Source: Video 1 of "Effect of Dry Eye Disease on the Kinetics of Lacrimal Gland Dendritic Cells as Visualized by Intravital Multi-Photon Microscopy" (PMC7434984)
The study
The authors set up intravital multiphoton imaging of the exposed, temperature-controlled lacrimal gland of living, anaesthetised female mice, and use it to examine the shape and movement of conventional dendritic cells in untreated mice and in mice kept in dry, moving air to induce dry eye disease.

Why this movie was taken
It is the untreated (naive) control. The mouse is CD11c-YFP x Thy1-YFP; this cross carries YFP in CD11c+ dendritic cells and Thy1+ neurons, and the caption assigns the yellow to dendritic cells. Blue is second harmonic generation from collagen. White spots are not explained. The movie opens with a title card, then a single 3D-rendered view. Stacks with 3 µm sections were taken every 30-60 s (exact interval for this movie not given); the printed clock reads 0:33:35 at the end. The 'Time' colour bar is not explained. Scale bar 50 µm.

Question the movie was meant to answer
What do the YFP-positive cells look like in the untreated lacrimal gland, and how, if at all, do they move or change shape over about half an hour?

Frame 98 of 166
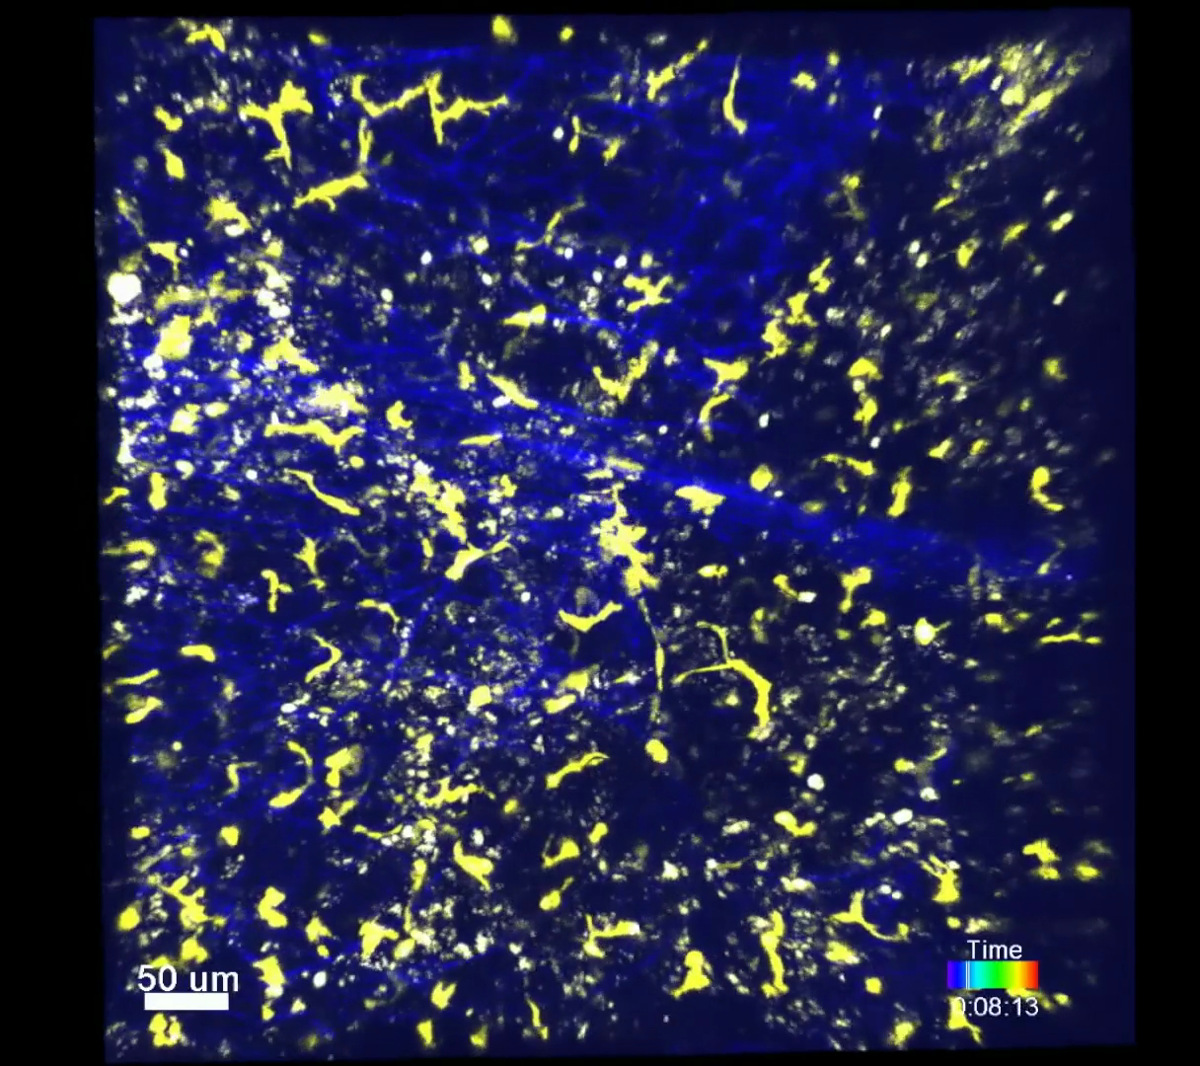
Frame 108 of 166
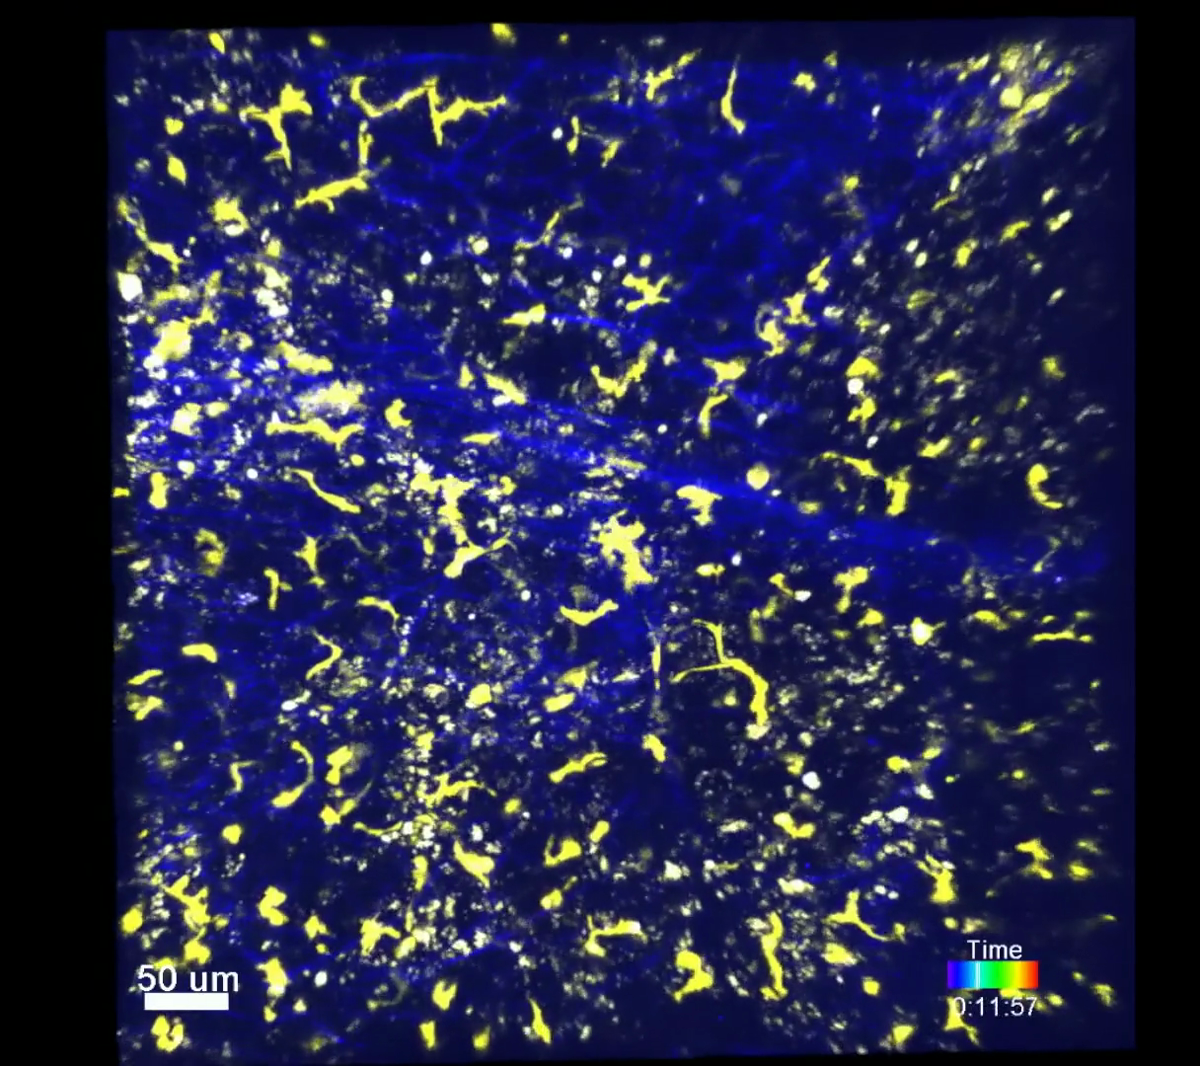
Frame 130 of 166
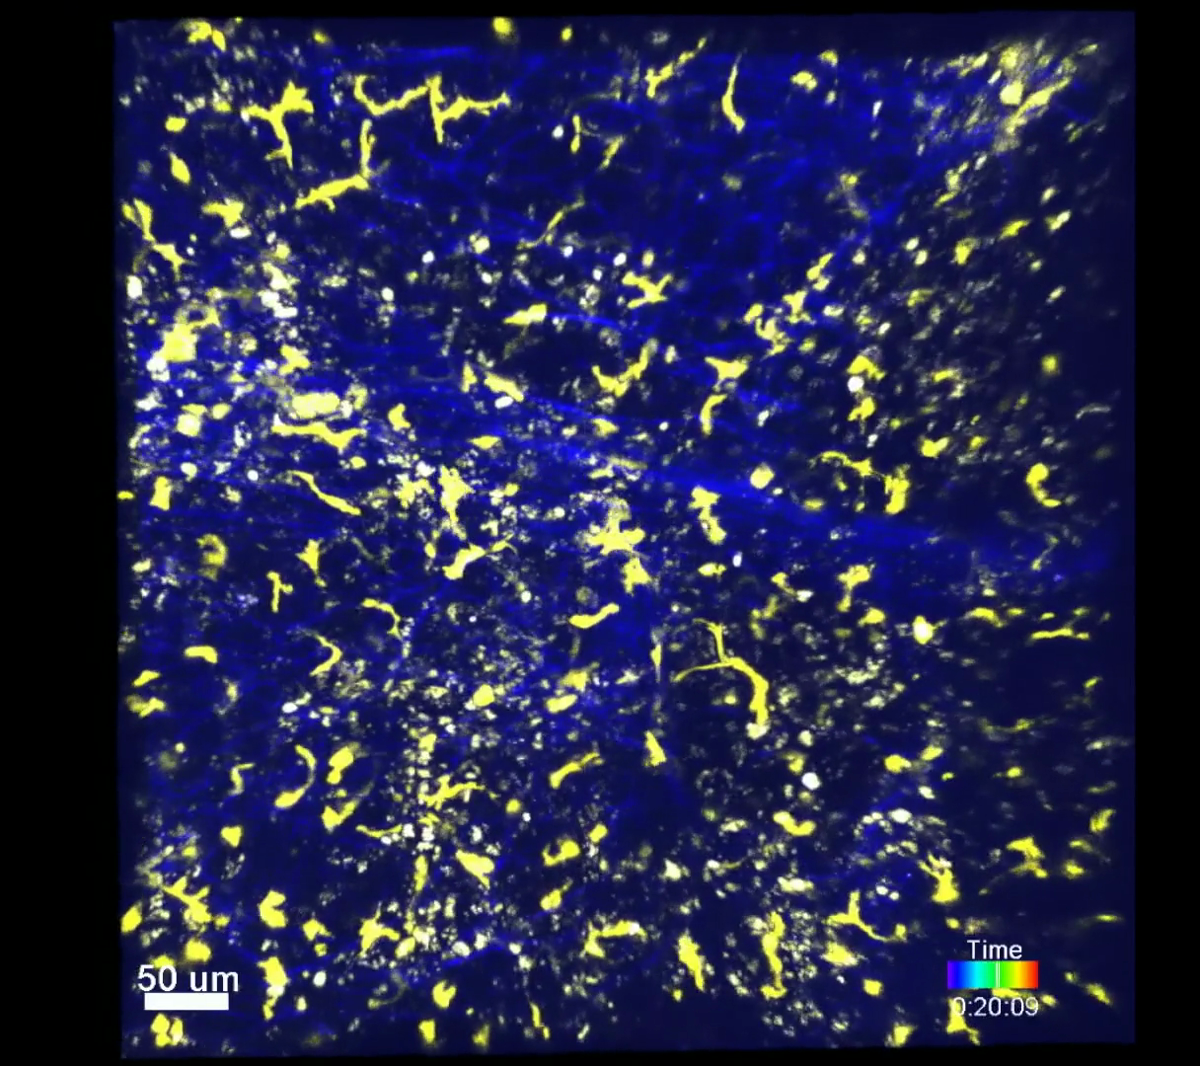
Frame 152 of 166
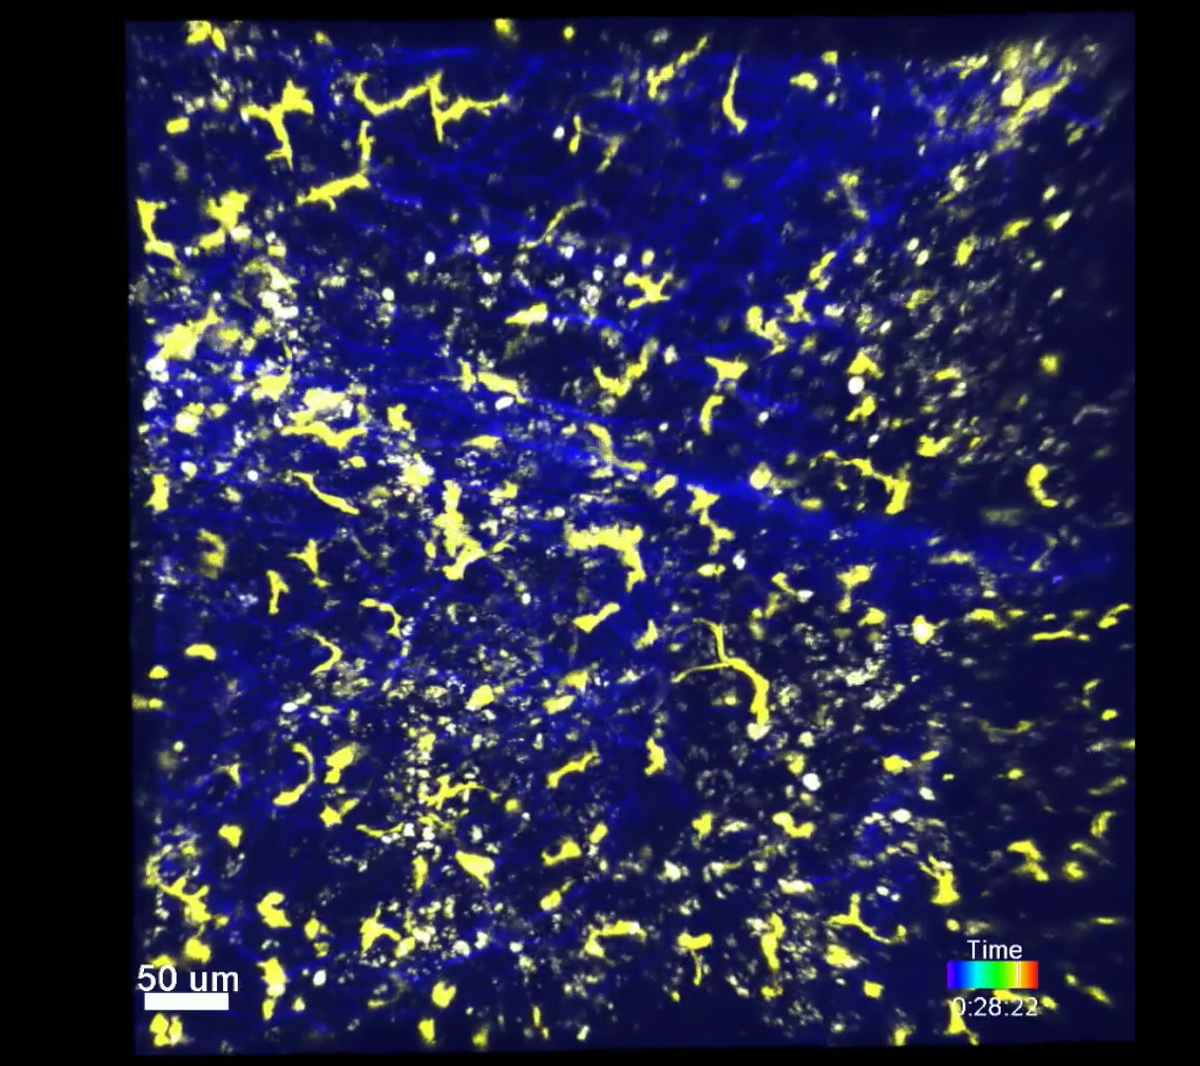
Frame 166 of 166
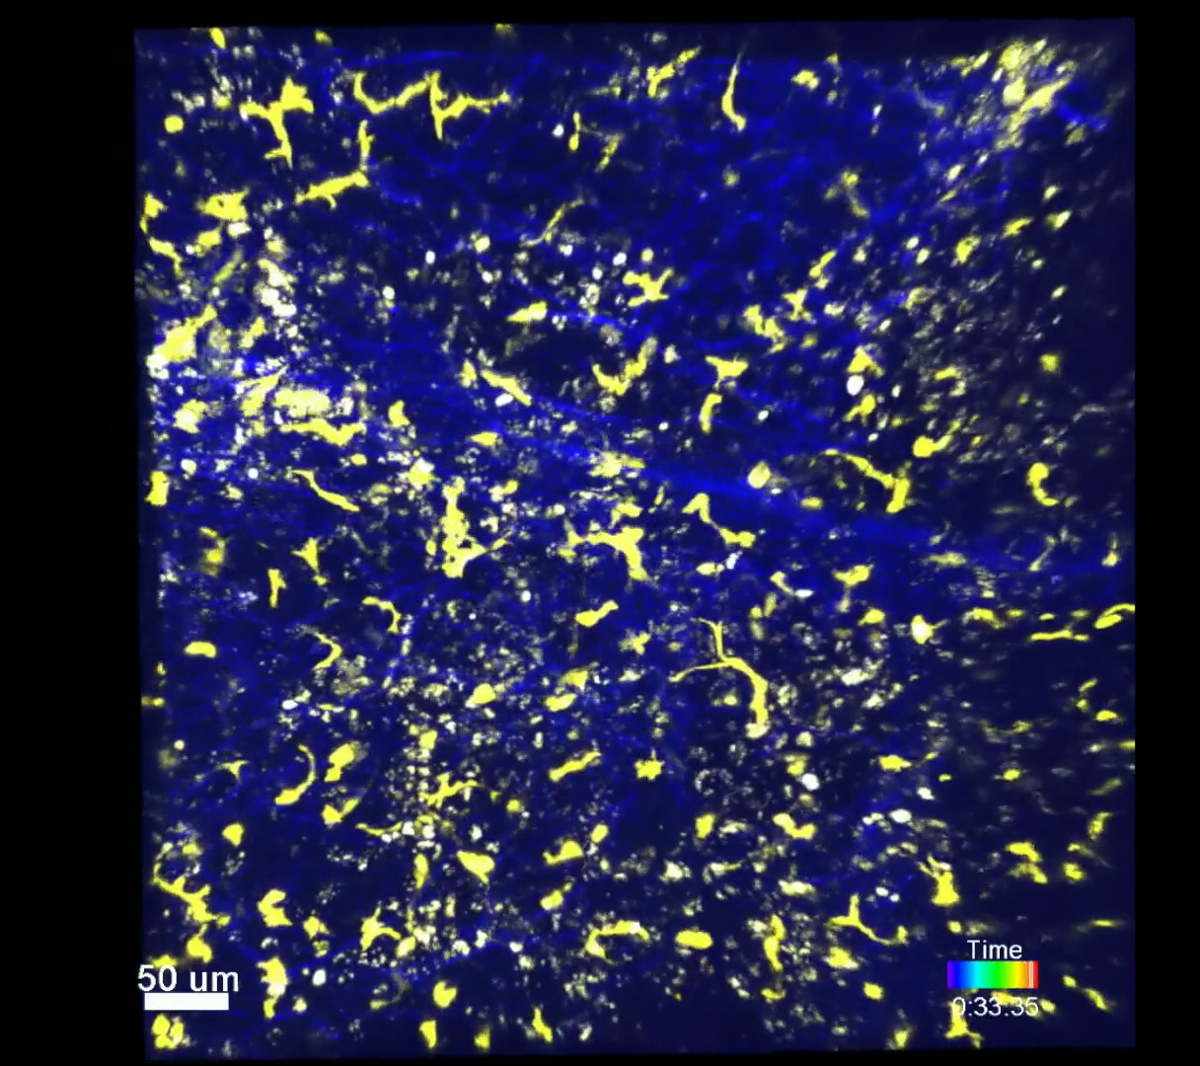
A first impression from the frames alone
YFP-positive processes transiently close into a ring around a dark centre, then open. Frames: a diffuse, partly curved YFP patch from about 14 min (frame 114) sharpens into a loop by frames 123-128. The loop stays readable in frames 130-133 and is an open process by frame 137. It is roughly 20 µm across by eye, with a dark centre of under about 10 µm. The notes do not describe it. Established: phagocytic cups, and cells wrapped around a capillary or acinar tip, can both look like a ring around unlabelled material. Inference: a cell may have briefly enclosed a cell-sized or smaller object and then released it or finished uptake. Two processes crossing at different depths could give the same picture.

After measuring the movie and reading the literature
Moving process beside fixed arm resembles a ring
In one spot of an untreated mouse tear gland, a ring that seems to close around something for a few minutes is more likely a moving strand of one glowing cell lying beside or across the fixed arm of another, although the flattened movie cannot show whether they touch.

The ring is in the picture, once, in one movie. Above a large pale YFP cell at the left edge of the field, a yellow loop becomes readable at about 15 minutes, is well closed from about 18 to 21 minutes, and is gone by about 25. Its dark centre shrinks from about 10 to 5.5 µm across. A general hole detector also finds it, in five consecutive stacks.

The two sides have different histories. The lower and right side is an arm of the pale cell, present throughout the movie. The upper side moves. Traced back, it begins as a separate round yellow body at time 0, stretches into a band, and drifts towards the arm at about 1.9 µm/min. At the moment of best closure it is continuous with a knob and a streak running to the upper right, well outside the ring. The simplest reading is a moving strand lying beside or across a standing arm.

What became of the strand is unclear. A yellow mass appears on the far side of the arm from frame 134, which suggests that the cell crossed. Several measurements speak against taking that as shown. The arc had already lost half its signal two stacks before most of the mass appeared; the jump would need more than 10 µm/min; the arc stalled short of the arm; and a streak leaving to the right gained about as much signal as the neighbouring knob lost. The paired loss and gain beat 3,000 random windows, but all three other places with similarly large losses also had a nearby gain, so it marks moving cells in general.

Enclosure of an object is not supported. The centre was equally dark before the ring formed, and its collagen signal shows no step at closure. Still, the gap narrows, the arc joins the pale body, and an unlabelled target would be invisible, so uptake, or a second process of the same cell, remains possible. Contact is untested, because the movie is a flattened rendering.

Neither of the two dry-eye movies shows a comparable event, though one is too coarse for this to weigh much. The paper's passages and six figures do not describe it; its plots do include a few mobile naive cells. A related study found weak uptake by CD11c+ macrophages of the salivary gland in vitro. Following arc and arm through the original z-stacks for frames 112-144 would settle whether they meet.

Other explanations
1. Enclosure or uptake of an unlabelled object, about 12%. For: the gap narrows from about 10 to 5.5 µm while the arc also joins the pale body. Against: half the rim is a standing arm, the other edge comes in from outside, the gap looked the same before, and no dark vacuole is seen in the cell afterwards. An unlabelled target would be invisible, so it cannot be ruled out. Missing test: target, membrane or dead-cell label.
2. The pale cell itself extending and retracting a second process, about 13%. For: at 126-132 the arc joins its body, and at 130-132 the ring stays attached to it while the streak leaves. Against: arc material traces back to a separate body; no cell-specific colour separates them.
3. Focus, drift or compression, about 5%. For: slow drift, moving block edge, saturated display. Against: local shifts under 3.3 px; arm, body and granules stay in place.
4. Wrapping of a capillary or acinar tip: not testable here, no such label; counted under 1.

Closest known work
PMC7434984 (source, opened): same movie; mostly sessile dendritic naive cells, some mobile ones plotted. It does not describe one cell's process meeting or overlapping another's.
PMC7227427 (opened, passages): same group and cross, cornea; dendritic-cell motility and contact with nerves. Other tissue and partner; no rings in the passages read.
PMC8766464 (opened, passages): CD11c+ macrophages of steady-state mouse salivary gland, with weak phagocytic activity in vitro. A related gland, no live imaging in passages read; it mildly disfavours uptake and shows CD11c+ cells in glands include macrophages.
PMC7262594 (abstract only, not opened): engulfment by fly macrophages in vivo.
Left as new: only this single, undescribed apparent ring.

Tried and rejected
The first hole search wandered outside the ring after frame 128; replaced by tracked seeds. The second pale body near (320,400) did not match the described sequence. Detector hits on scale-bar and clock lettering were ignored. The arm-overlap score (0.41-0.74) was inconclusive: the arm's outline is not constant by that measure. The claim that one cell demonstrably crossed the arm was withdrawn after the matched comparison, speed and timing checks.

